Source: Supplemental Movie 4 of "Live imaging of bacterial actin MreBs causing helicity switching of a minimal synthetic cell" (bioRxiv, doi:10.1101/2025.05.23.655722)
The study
Spiroplasma eriocheiris is a wall-less helical swimming bacterium with five actin homologs, MreB1-5. The authors express MreB4 and MreB5 in the minimal synthetic bacterium JCVI-syn3B, and use tagging, altered expression, photobleaching, photoactivation and the inhibitor A22 to study what each protein does and how it behaves.

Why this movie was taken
It belongs to a set of three (Movies S3-5) of syn3B cells whose MreB4 carries a 12-residue tetracysteine (TC) tag, tried as a small alternative to mCherry. The tag was placed at the N-terminus, the C-terminus or just after residue Y225. From the order in the text this is probably the C-terminal version, but that is not confirmed; MreB5 is presumably co-expressed. The view is a single greyscale transmitted-light panel, probably phase contrast, with no visible fluorescence channel; cells appear dark. Scale bar 10 µm. There are 58 frames and no printed clock; the general methods give 30 frames per second, not confirmed for this file.

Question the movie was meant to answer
What shape do cells carrying this tagged MreB4 have, and does any part of them change shape or position over time?

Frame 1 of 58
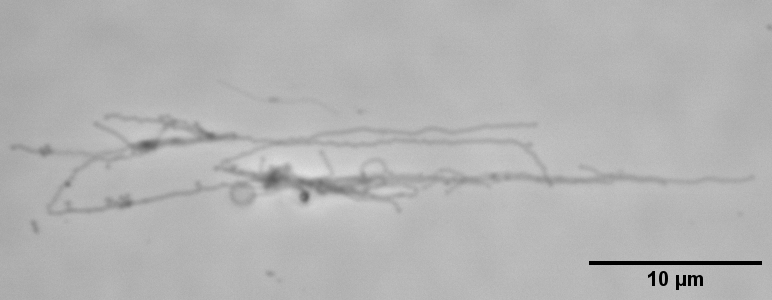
These are wall-less syn3B cells drawn out into long, thin filaments, far from the roughly spherical, submicrometre form usual for this minimal bacterium. With no peptidoglycan, only the membrane and whatever lies beneath it set the shape. MreB is an ATP-binding actin homolog that polymerises into membrane-associated filaments. In earlier work, co-expressing Spiroplasma MreBs made syn3B cells helical and able to swim, probably because differing MreB filaments under the membrane bend the cell and change its handedness. Here MreB4 carries a small TC tag, so the test is whether the tagged protein still shapes cells and drives any movement.

The filaments run for many micrometres and are gently wavy in places, but no regular helix is clear. They meet at dense knots and side branches, which could be incompletely divided cells, true branching, or separate cells adhering and crossing. Their shared long axis may reflect flow stretching a chain stuck to the glass, so elongation need not come from MreB alone. Beside the largest knot, a pale-centred sphere about 1.4 µm wide is probably a swollen cell that has lost cytoplasm; small dark beads on the filaments may be compact cells or blebs. Contrast reports cell mass, not MreB4, and motility cannot be judged from one frame.

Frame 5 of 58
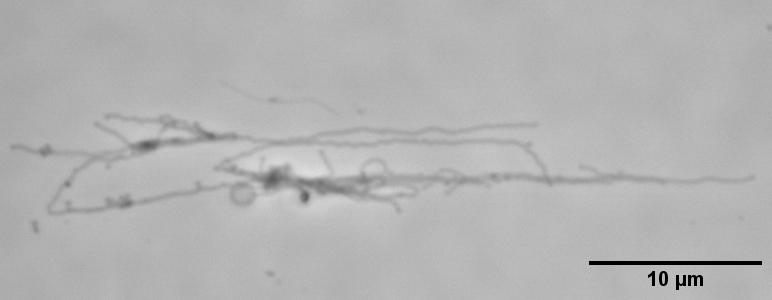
The filament network holds its shape over this interval: its bends, knots, loops and long free tips stay where they were, and no bend travels along a filament. If the frame rate really is 30 per second, only about 0.13 s has passed. In swimming Spiroplasma, the helix shift runs along the body at roughly 9 µm per second (PMC9710875), so one would have moved about a micrometre here, enough to see. Slower remodelling, or the weaker movements expected of a reconstituted system, could still be missed.

The stillness also suggests that much of the network is adhering to the glass or to itself, which would hide any weak force from MreB. Loosely held bodies do move: the small two-lobed body beside the network's bent end rocks by roughly 10°, a tiny speck beyond the main bundle's far end jitters by about 0.3 µm, and the tip of one short side branch swings about 0.1 µm and returns. Brownian motion would do all this. The pale sphere neither swells nor bursts, so it is stable on this timescale.

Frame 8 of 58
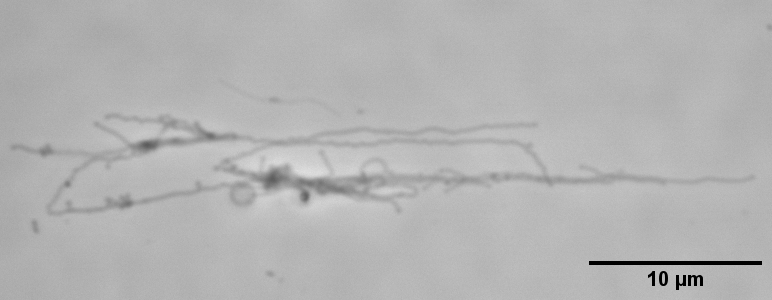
The filament network again keeps its form, with no bend, twist or coil appearing or travelling along any long cell, so over about 0.1 s more (if 30 frames per second holds) there is no sign of MreB-driven shape change. The short, straight branch standing about 1.3 µm off the main bundle is informative: its tip looks free, yet it keeps its angle. A shorter, thinner branch on the bundle's opposite side, farther along, does swing by nearly 0.1 µm, as a thin wall-less tube held at its base would under thermal motion. The longer branch is therefore probably stuck to the glass along its length, or stiffened from within, perhaps by MreB filaments.

The small loop farther along the bundle also stays closed and round, about 1.6 µm across. These filaments can therefore hold tight curvature, but a stable loop could reflect adhesion as easily as a curved cytoskeleton. The faint outlying filament changes no more than the frame-to-frame flicker, giving no evidence of swimming.

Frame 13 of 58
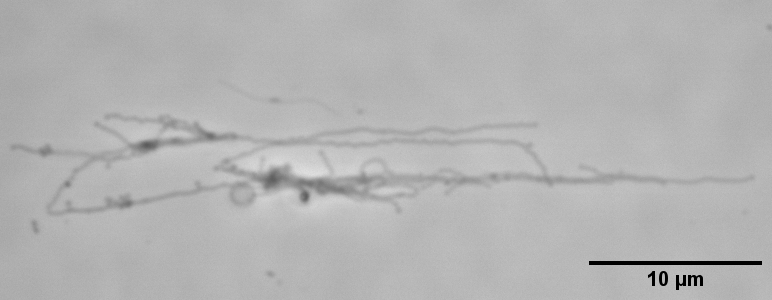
The long filaments again keep their shape: over roughly 0.17 s (if 30 frames per second holds) no bend travels along a cell, so there is still no sign of MreB-driven movement; only the short branch below the bundle swings slightly. The faint outlying filament is useful here, because it touches no other cell in view yet keeps the same curve and position. It is therefore probably held to the glass too, and contacts within the network cannot be the only reason for the stillness.

That filament is a thin tube with one denser swelling partway along, perhaps a cell body with two narrow extensions, or cytoplasm gathered in one place. The swelling neither slides nor splits. In simple lipid tubes, membrane tension can make beads form and move, so these stable tubes suggest low tension, adhesion, or support from an internal skeleton. MreB could supply that support, but unlabelled contrast cannot show it.

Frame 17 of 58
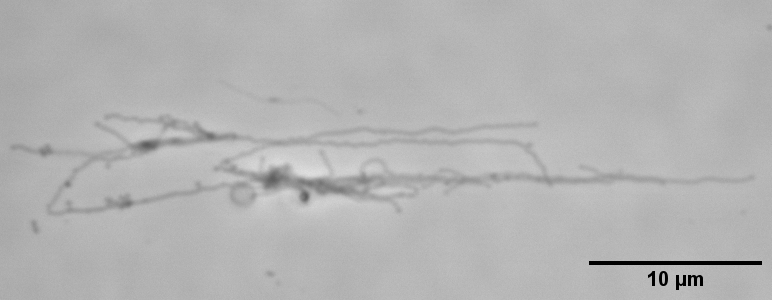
The filament network still shows no active shape change: over about 0.13 s more (roughly 0.5 s since the start, if 30 frames per second holds), no bend travels and no long branch swings.

Where the two long upper filaments run together and then separate, the fork keeps its position. Two sticky membranes free to move could zip together or peel apart there, so the filaments are probably pinned to the glass on either side, or the fork is a true branch of one cell.

The dense, rounded body beside the main bundle, about 0.6–0.8 µm across, also stays put, and a thin stalk appears to join it to the bundle. It may be a bud or side cell that never elongated. Unlike the pale sphere, it appears to have kept its cytoplasm. Whether its MreB4 level differs cannot be told without fluorescence. The pale sphere holds its outline, but a small dense grain at its edge moves about 0.3 µm along the rim. It is probably loose material just inside the membrane, or a small body touching it outside, and random motion would suffice.

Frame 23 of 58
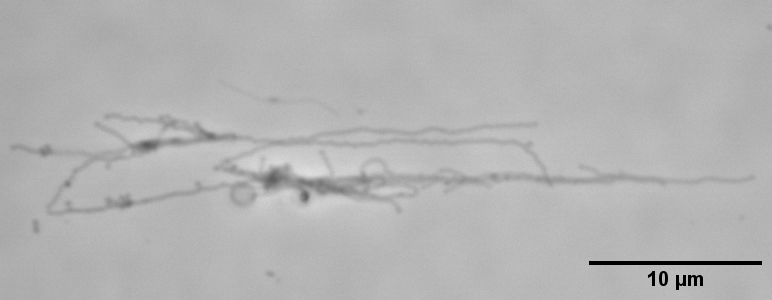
The network again keeps its form over about 0.2 s more (if 30 frames per second holds), with no bend travelling and no long branch or loop opening, so MreB4-TC still shows no sign of driving movement. The small two-lobed body near the network's bent end, about 0.7 µm long, rocks again: it turns by roughly 10°, from leaning to nearly upright, mostly in the last frame, while staying in place. A short knobbed stub on the network's lower arm sways by about 0.1 µm, and a tiny speck beyond the far end of the main bundle shifts by roughly 0.3 µm.

Thermal motion probably explains all three. A free body as small as the two-lobed one should turn by tens of degrees in that time, so the modest turn suggests a loose tether or drag from nearby glass; active bending cannot be excluded, but no change in its shape shows it. These movements serve as an internal control: the medium is fluid and the recording is live, which strengthens the view that adhesion or internal stiffness holds the long filaments still.

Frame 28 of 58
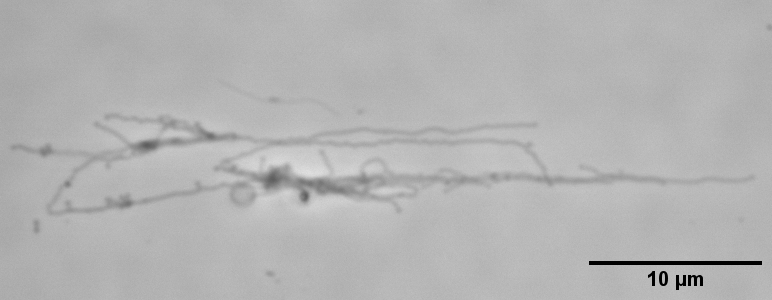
The long filaments again show no bending, twisting or growth over about 0.17 s (roughly 0.9 s in total, if 30 frames per second holds), so MreB4-TC still gives no visible sign of driving movement. The small two-lobed body near the network's bent end leans over, then returns to nearly upright, with no net travel. Brownian rocking about a loose attachment would do this, whereas a swimming cell would be expected to move along or pass a bend along its body. The wobble is small, and a weak active contribution cannot be excluded. The short, thin branch below the main bundle also swings at its free end by about 0.1 µm and stays pivoted at its base, again as thermal motion would allow.

The pale sphere keeps its width and stays beside the large knot. A free vesicle this size would probably drift only about 0.3 µm in this time, so its steadiness suggests attachment, though not strongly.

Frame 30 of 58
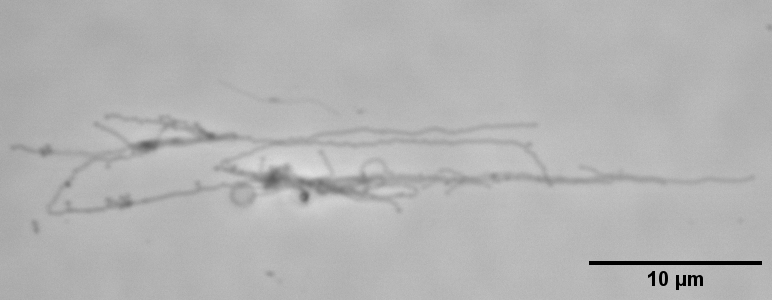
The two-lobed body near the network's bent end leans again, while the long filaments keep their bends and loops over about 0.07 s (if 30 frames per second holds). The body stays nearly upright for one frame, then tilts by a little over 10° in the next without travelling. A step this quick is within what Brownian rotation gives a particle about 0.7 µm long, even in a medium several times more viscous than water, so no motor activity is needed. Its return towards the earlier lean supports the reading of a loosely tethered body that rocks back and forth, though a small active contribution cannot be ruled out. The short branch below the bundle swings back at the same time, by just under 0.1 µm.

The long filaments show no matching motion, so the interval adds no evidence that MreB4-TC bends or moves these cells. It is too short to exclude slow remodelling, and adhesion could still mask a weak force.

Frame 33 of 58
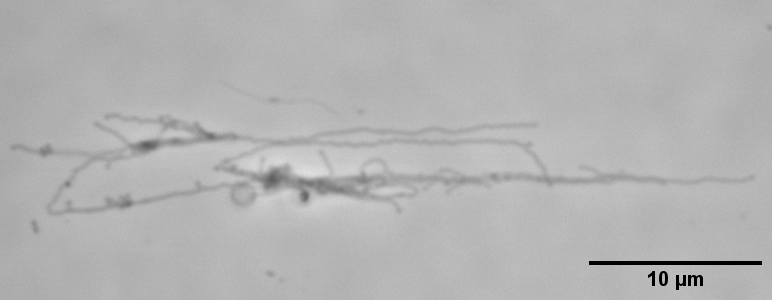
The cells again hold their shape over about 0.1 s (if 30 frames per second holds), so MreB4-TC still shows no sign of bending or moving them. The two short branches, one beside the large knot and one farther along the bundle, give the clearest test: each is a little over 1 µm long, and each moves by no more than about 0.03 µm, like the rest of the network. As a rough guess, a bare membrane tube this thin, anchored only at its base, would let its tip wander by about 0.2 µm given time, and the thinner branch below the bundle has already swung by about 0.1 µm. The steadiness of the other two therefore favours adhesion along their length or internal stiffening, but cannot separate the two.

The two-lobed body near the network's bent end keeps roughly its lean, while the tiny speck beyond the bundle's far end shifts by about 0.2–0.3 µm, consistent with Brownian motion.

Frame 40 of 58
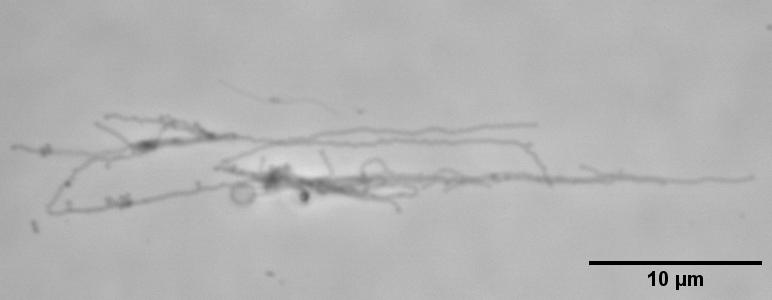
The long filaments still neither bend, twist nor grow over about 0.23 s (1.3 s in total, if 30 frames per second holds), but a small bead in the gap between the two long upper filaments changes sides. It had jittered against the upper filament; between one frame and the next it jumps about 0.3 µm and settles against the lower one. Both filaments keep their course, so the bead is probably a small vesicle, fragment or stub end moved by thermal motion, not cargo carried by MreB4-TC. The short branch below the bundle also swings by about 0.1 µm.

The sharp fold beside the large knot does not open: two thin arms meet at a fixed acute angle. A continuous wall-less tube resists so tight a bend, so if this is one cell, something must hold it, probably adhesion at the tip or a fixed internal curvature. It could equally be two cell ends stuck together, or a branch point.

The pale sphere keeps its width and its contact with the filament running along its edge, while the grain at its rim shifts back. The sphere may therefore be a swelling of that filament, though simple adhesion would look the same.

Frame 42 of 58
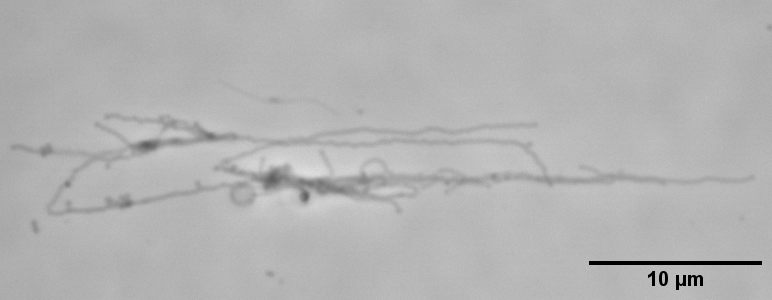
The long cells did not visibly change shape over about 0.07 s (if 30 frames per second holds), so MreB4-TC still shows no sign of driving movement. The shallow waves along the upper free-ended filament add one detail: their crests, two to three micrometres apart, stay in place. If this cell were a helix turning about its axis, the crests would appear to travel along it. At the roughly 9 µm per second known for Spiroplasma helix shifts, they would have moved about 0.6 µm. Their spacing is also wider than the helical pitch of about 1 µm seen when MreB5 is expressed in another wall-less bacterium (PMC9663586). The waves are therefore probably fixed bends, set by adhesion points or by a static internal curvature, though much slower rotation could be missed in so short a time.

The bead between the two long filaments stays against the lower one. The two-lobed body near the network's bent end keeps its lean, and the tiny speck beyond the bundle's far end drifts by only about 0.2 µm, as expected from Brownian motion.

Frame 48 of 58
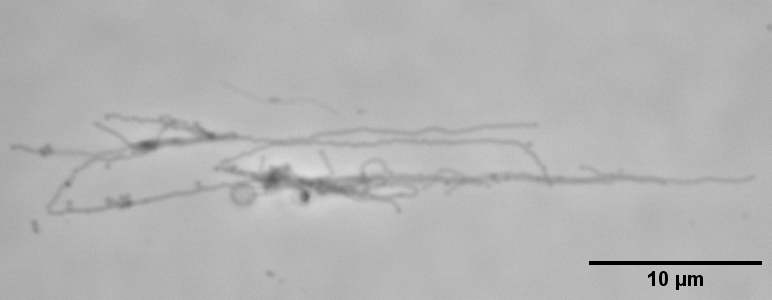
The long filaments hold their shape for another 0.2 s (about 1.6 s in total, if 30 frames per second holds), so MreB4-TC still shows no sign of driving movement. The small bead between the two long filaments stays against the lower one for most of this time, then leaves it by the last frame. The two-lobed body keeps its lean, and the tiny speck beyond the main bundle's far end shifts by about 0.25 µm, all consistent with Brownian motion.

This stillness has several possible causes that the movie cannot separate. The tag may impair MreB4: in earlier syn3B work, inserting the much larger mCherry into MreB4, but not into MreB5, abolished movement (PMC9710875), so MreB4 seems sensitive to tagging. In a related Spiroplasma MreB5 the C-terminal tail helps bind membrane (PMC9195046), but whether MreB4 uses its own end that way is not known. Alternatively, MreB4-TC may form filaments that stiffen the cells without cycling, its level relative to MreB5 may be wrong, or adhesion may hide weak forces. A comparison with untagged, freely floating cells would be needed.

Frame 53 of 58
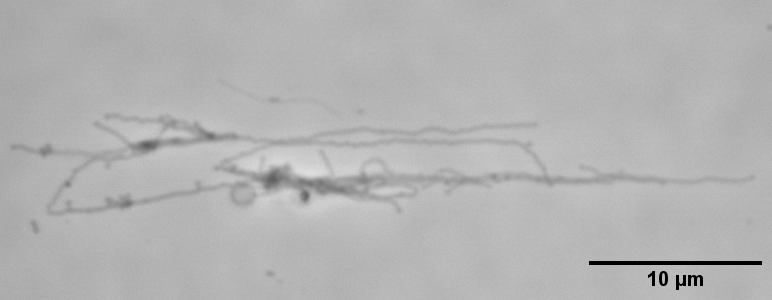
The long filaments still neither bend nor slide over about 0.17 s (roughly 1.7 s in total, if 30 frames per second holds), so MreB4-TC again gives no visible sign of driving movement. The bead between the two long filaments is back against the upper one, so its move was reversible, as expected of a trapped particle diffusing in the gap. The two-lobed body near the network's bent end leans a little more without travelling, continuing its rocking. The tiny speck beyond the main bundle's far end shifts by about 0.4 µm, within what Brownian motion gives a submicrometre particle.

One qualification: the lack of growth or tip extension says little. The closely related syn3A takes about two hours to double (PMC6609329), so even a 20 µm filament would lengthen by only a few nanometres in this whole recording, far below what the microscope resolves. The movie therefore tests fast, swimming-type motion only. How these cells became filamentous and branched, whether by growth with incomplete division, MreB assembly or flow, happened before filming.

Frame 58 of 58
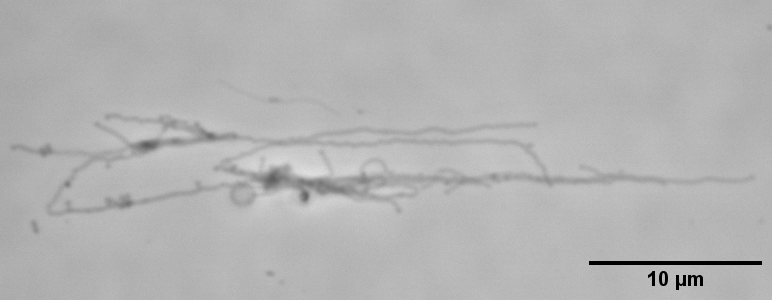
The long filaments end the recording as they began it, with no travelling bend, twist or coil over this last 0.17 s, or over about 1.9 s in total if 30 frames per second holds. The tiny speck beyond the main bundle's far end moves about 0.7 µm farther away, its largest displacement so far. Until shortly before, it had jittered around one place, less widely than free diffusion at its frame-to-frame pace would carry it, so it has probably slipped a loose tether or weak contact. Brownian motion can carry a free particle of a few hundred nanometres that far. The two-lobed body still tilts without travelling.

The pale sphere has the filament along its upper edge and a faint, thin thread running from its other side toward the large knot. This favours a swelling on a continuous membrane tube over a separate adhering cell, though a thread crossing beneath it would look similar.

The answer here is therefore long, branched, largely non-helical cells with no detectable fast movement beyond the jiggling of short stubs and small bodies. Whether MreB4-TC is inactive, stiffens them statically, or is masked by adhesion remains open.

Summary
Syn3B has no cell wall, so its shape depends on the membrane and on any skeleton beneath it. In earlier work, co-expressed MreB4 and MreB5 made syn3B helical and motile (PMC9710875), probably because unlike MreB filaments bend the membrane together. Here, cells carrying MreB4-TC are already long, thin filaments at the start, joined or stuck together at knots, branches and loops. These hold their form from frame 1 to frame 58, about 1.9 s if 30 frames per second holds. The shallow waves stay fixed, and no kink or twist travels along a cell.

Only small parts move. The two-lobed body near the network's bent end rocks through about 20° without travelling. Several short side stubs swing by about 0.1 µm. A bead in the gap between the two long upper filaments jumps about 0.3 µm to the lower one at frame 39 and is back by frame 49. A grain on the pale sphere's rim shifts about 0.3 µm and returns. The speck beyond the main bundle stays within about half a micrometre of its start until frame 52 (1.7 s), then lies 1.3 µm away by frame 58. Brownian motion probably explains all of these. The long filaments are therefore probably held by adhesion, internal stiffness, or both. Their growth and branching happened before filming.

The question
The movie answers partly. On shape, frame 1 is already clear: the cells are long, branched and gently wavy. The upper filament's waves are 2–3 µm apart and its neighbour has finer, irregular wiggles, so no regular helix is seen, although one finer than the optical resolution would be missed. On movement, frames 1, 13, 30, 42 and 58 show the same bends, long branches, tips and loops; the long isolated stretches stay within a few hundredths of a micrometre. Only short stubs and small bodies move. This rules out obvious, fast, swimming-type motion in this one cluster. It does not test slow remodelling, and adhesion could hide weak forces.

The paper's other movies help. Movie S1 labels 50% of untagged MreB4–5 cells with promoter Pnat as motile, and 18% with Ptuf, so lost motility is a fair suspicion here, though one stuck cluster cannot prove it. The same movie shows long, branched, beaded filaments with MreB5 alone under Pnat, so this shape need not come from MreB4-TC. Movie S3, another cell set of the same tag series, also shows a wavy filament that keeps its bends. Without fluorescence or matched controls, neither the shape nor the stillness can be assigned to MreB4-TC.

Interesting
1. Knots, beads and side branches (all frames) may be cells that grew without completing division. Syn3.0, which lacks genes restored in syn3A, forms extensive filaments and vesicles (PMC6609329), and Mycoplasma capricolum expressing Spiroplasma MreBs makes long, branched cells attributed to faulty septation (PMC9663586). MreB might therefore disturb division here. Confidence is low to moderate; cells could simply adhere. Membrane-dye photobleaching would test continuity, DNA staining would show chromosome spacing, and MreB-free cells would be the control.

2. The pale sphere, about 1.4 µm wide, is probably a swelling on a filament, stable throughout. It could be a stretch where the skeleton has detached and the membrane has rounded up, and the grain moving along its rim could be loose material inside. Confidence is moderate for a swelling, low for the cause and the grain. Fluorescent MreB, a membrane dye and osmotic shifts would test it.

3. The tag may be the reason for the stillness. Inserting mCherry into MreB4 abolished movement in earlier work, while the same fusion in MreB5 did not (PMC9710875). Confidence is low, because these cells may simply be stuck. Free-floating cells with each tag position, beside untagged cells, would test it.

